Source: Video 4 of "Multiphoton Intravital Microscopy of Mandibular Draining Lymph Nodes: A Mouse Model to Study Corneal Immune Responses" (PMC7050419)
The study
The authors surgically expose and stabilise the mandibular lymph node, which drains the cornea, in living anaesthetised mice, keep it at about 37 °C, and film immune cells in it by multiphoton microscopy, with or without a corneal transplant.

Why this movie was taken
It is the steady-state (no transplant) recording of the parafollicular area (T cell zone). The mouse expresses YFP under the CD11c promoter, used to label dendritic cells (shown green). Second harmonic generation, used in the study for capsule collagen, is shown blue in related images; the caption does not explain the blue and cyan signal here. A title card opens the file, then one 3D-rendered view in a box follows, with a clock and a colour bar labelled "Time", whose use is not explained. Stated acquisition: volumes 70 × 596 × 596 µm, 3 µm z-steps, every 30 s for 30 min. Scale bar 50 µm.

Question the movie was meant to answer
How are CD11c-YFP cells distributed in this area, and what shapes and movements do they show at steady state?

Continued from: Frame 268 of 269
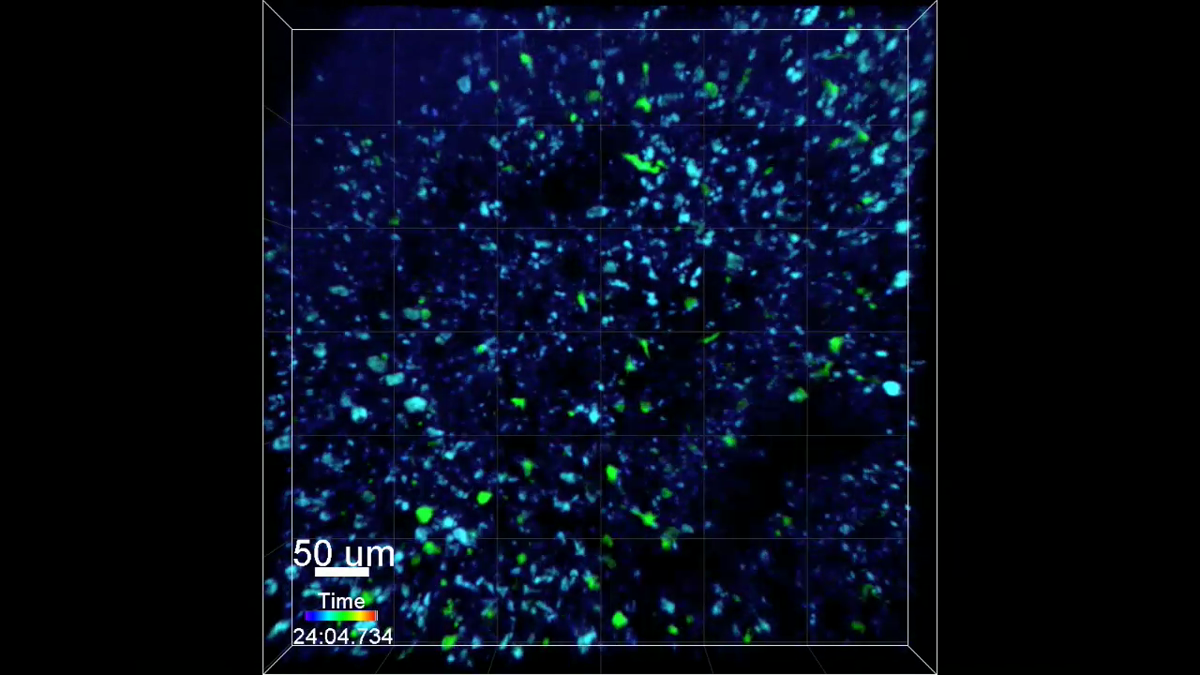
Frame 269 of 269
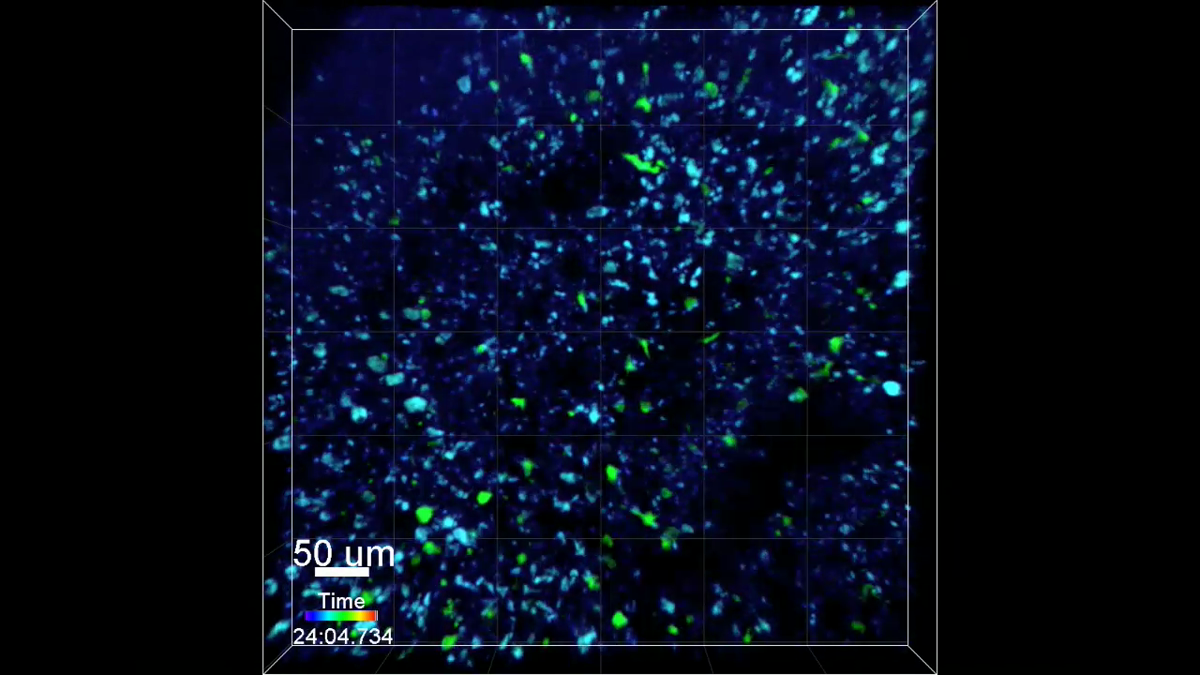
The YFP-positive cells show no change here because no tissue time has passed: the clock stays at 24:04.734. The long cell by the upper signal-poor patch, the arc-shaped cell right of centre and the branched lower cell keep identical outlines, so whether that cell would extend its arm again stays unknown.

Over about 24 minutes, the unchallenged T cell zone held scattered, mostly single YFP-positive cells, rounded, spindle-shaped or branched. Most reshaped within minutes while their bodies moved only a few micrometres. This fits resident dendritic cells probably using actin-driven dendrites to sample passing T cells, as described in other nodes. A minority, roughly one in ten of those that could be followed, moved more than 10 µm; the clearest were small cells crawling at about 3 to 4 µm per minute, in different directions and with pauses. The zone therefore holds mostly fixed sentinels and a few roaming cells even without a graft. Anchorage to stroma and contact with T cells remain inferred, since neither partner is labelled. The roaming cells may be recently arrived dendritic cells or other CD11c-expressing leukocytes, and the second population's identity also stays unresolved.

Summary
The mandibular node collects lymph from the head, including the eye. In other nodes, T-zone dendritic cells hold fairly fixed sites on stromal fibres and sweep dendrites across passing T cells. Here, YFP-positive cells were already scattered through the unchallenged tissue at 0:00, mostly singly, some compact and others elongated. Most kept their sites to 24:05 while changing outline independently, so they probably remodelled their own actin. A branched lower cell sprouted a second arm at about 5:30, lengthened it to about 18 µm by 14:48, drew it back to about 11 µm by 18:31, partly re-extended it by about 21:00 and retracted it again by 24:05; its first arm persisted. A few small cells travelled instead. One crawled about 65 µm from the upper edge by 20:22, at 3 to 4 µm per minute; another covered about 35 µm between about 11:00 and 21:00, then paused; a third body moved about 16 µm away from a large second-population body. They shared no direction. At 20:59, and from 22:13 to 23:28, most of the field brightened and then dimmed in single steps, best explained by signal level rather than cells arriving or leaving.

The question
The movie answers this largely. YFP-positive cells are distributed singly or in loose groups, unevenly, with more in the lower half and fewer in the signal-poor patches (frames 151 and 223). They are rounded, spindle-shaped or branched (223, 256), and many are small. Most bodies move only a few micrometres while outlines and arms change over one to several minutes (187, 223, 256, 267, 269). Roughly one in ten of those that could be followed moves more than 10 µm, without a common heading (187, 223, 250). This agrees with the authors' description of a zoomed steady-state view, whose clock and cells match this recording, in which smaller cells are more motile than larger probing ones. The projected depth and 37-second intervals still hide vertical movement and make speeds approximate. CD11c-YFP does not prove dendritic-cell identity, and contact with T cells is invisible. The movie alone cannot show that this behaviour is specific to steady state.

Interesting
First, some of the sessile YFP-positive cells may be T-zone macrophages, which in other work express CD11c and migrate little. I am confident they are sessile, but unsure of their identity. MerTK and CX3CR1 staining, or a Zbtb46 reporter, would separate macrophages from conventional dendritic cells.

Second, the small crawling cells may be migratory dendritic cells that have recently entered from drained tissue, or other CD11c-expressing leukocytes such as monocytes or activated lymphocytes. Their movement is clear, but their identity is a guess. At 3 to 4 µm per minute they are slower than T cells in other nodes, which average more than 10 µm per minute (PMC4865483). Photoconverting cells in the conjunctiva or skin, with CCR7 and MHC-II staining afterwards, would test it. Binding of CLEC-2 on dendritic cells to stromal podoplanin, needed elsewhere for spreading and migration on stroma (PMC3556784), could be blocked to see whether crawling and probing both stop.

Third, the long cell stays beside a signal-poor patch throughout. If the patch is a vessel, the cell could be perivascular and meet entering T cells. The persistence is clear, but the vessel is a guess. Intravenous dextran, anti-PNAd labelling and transferred labelled T cells would test it.

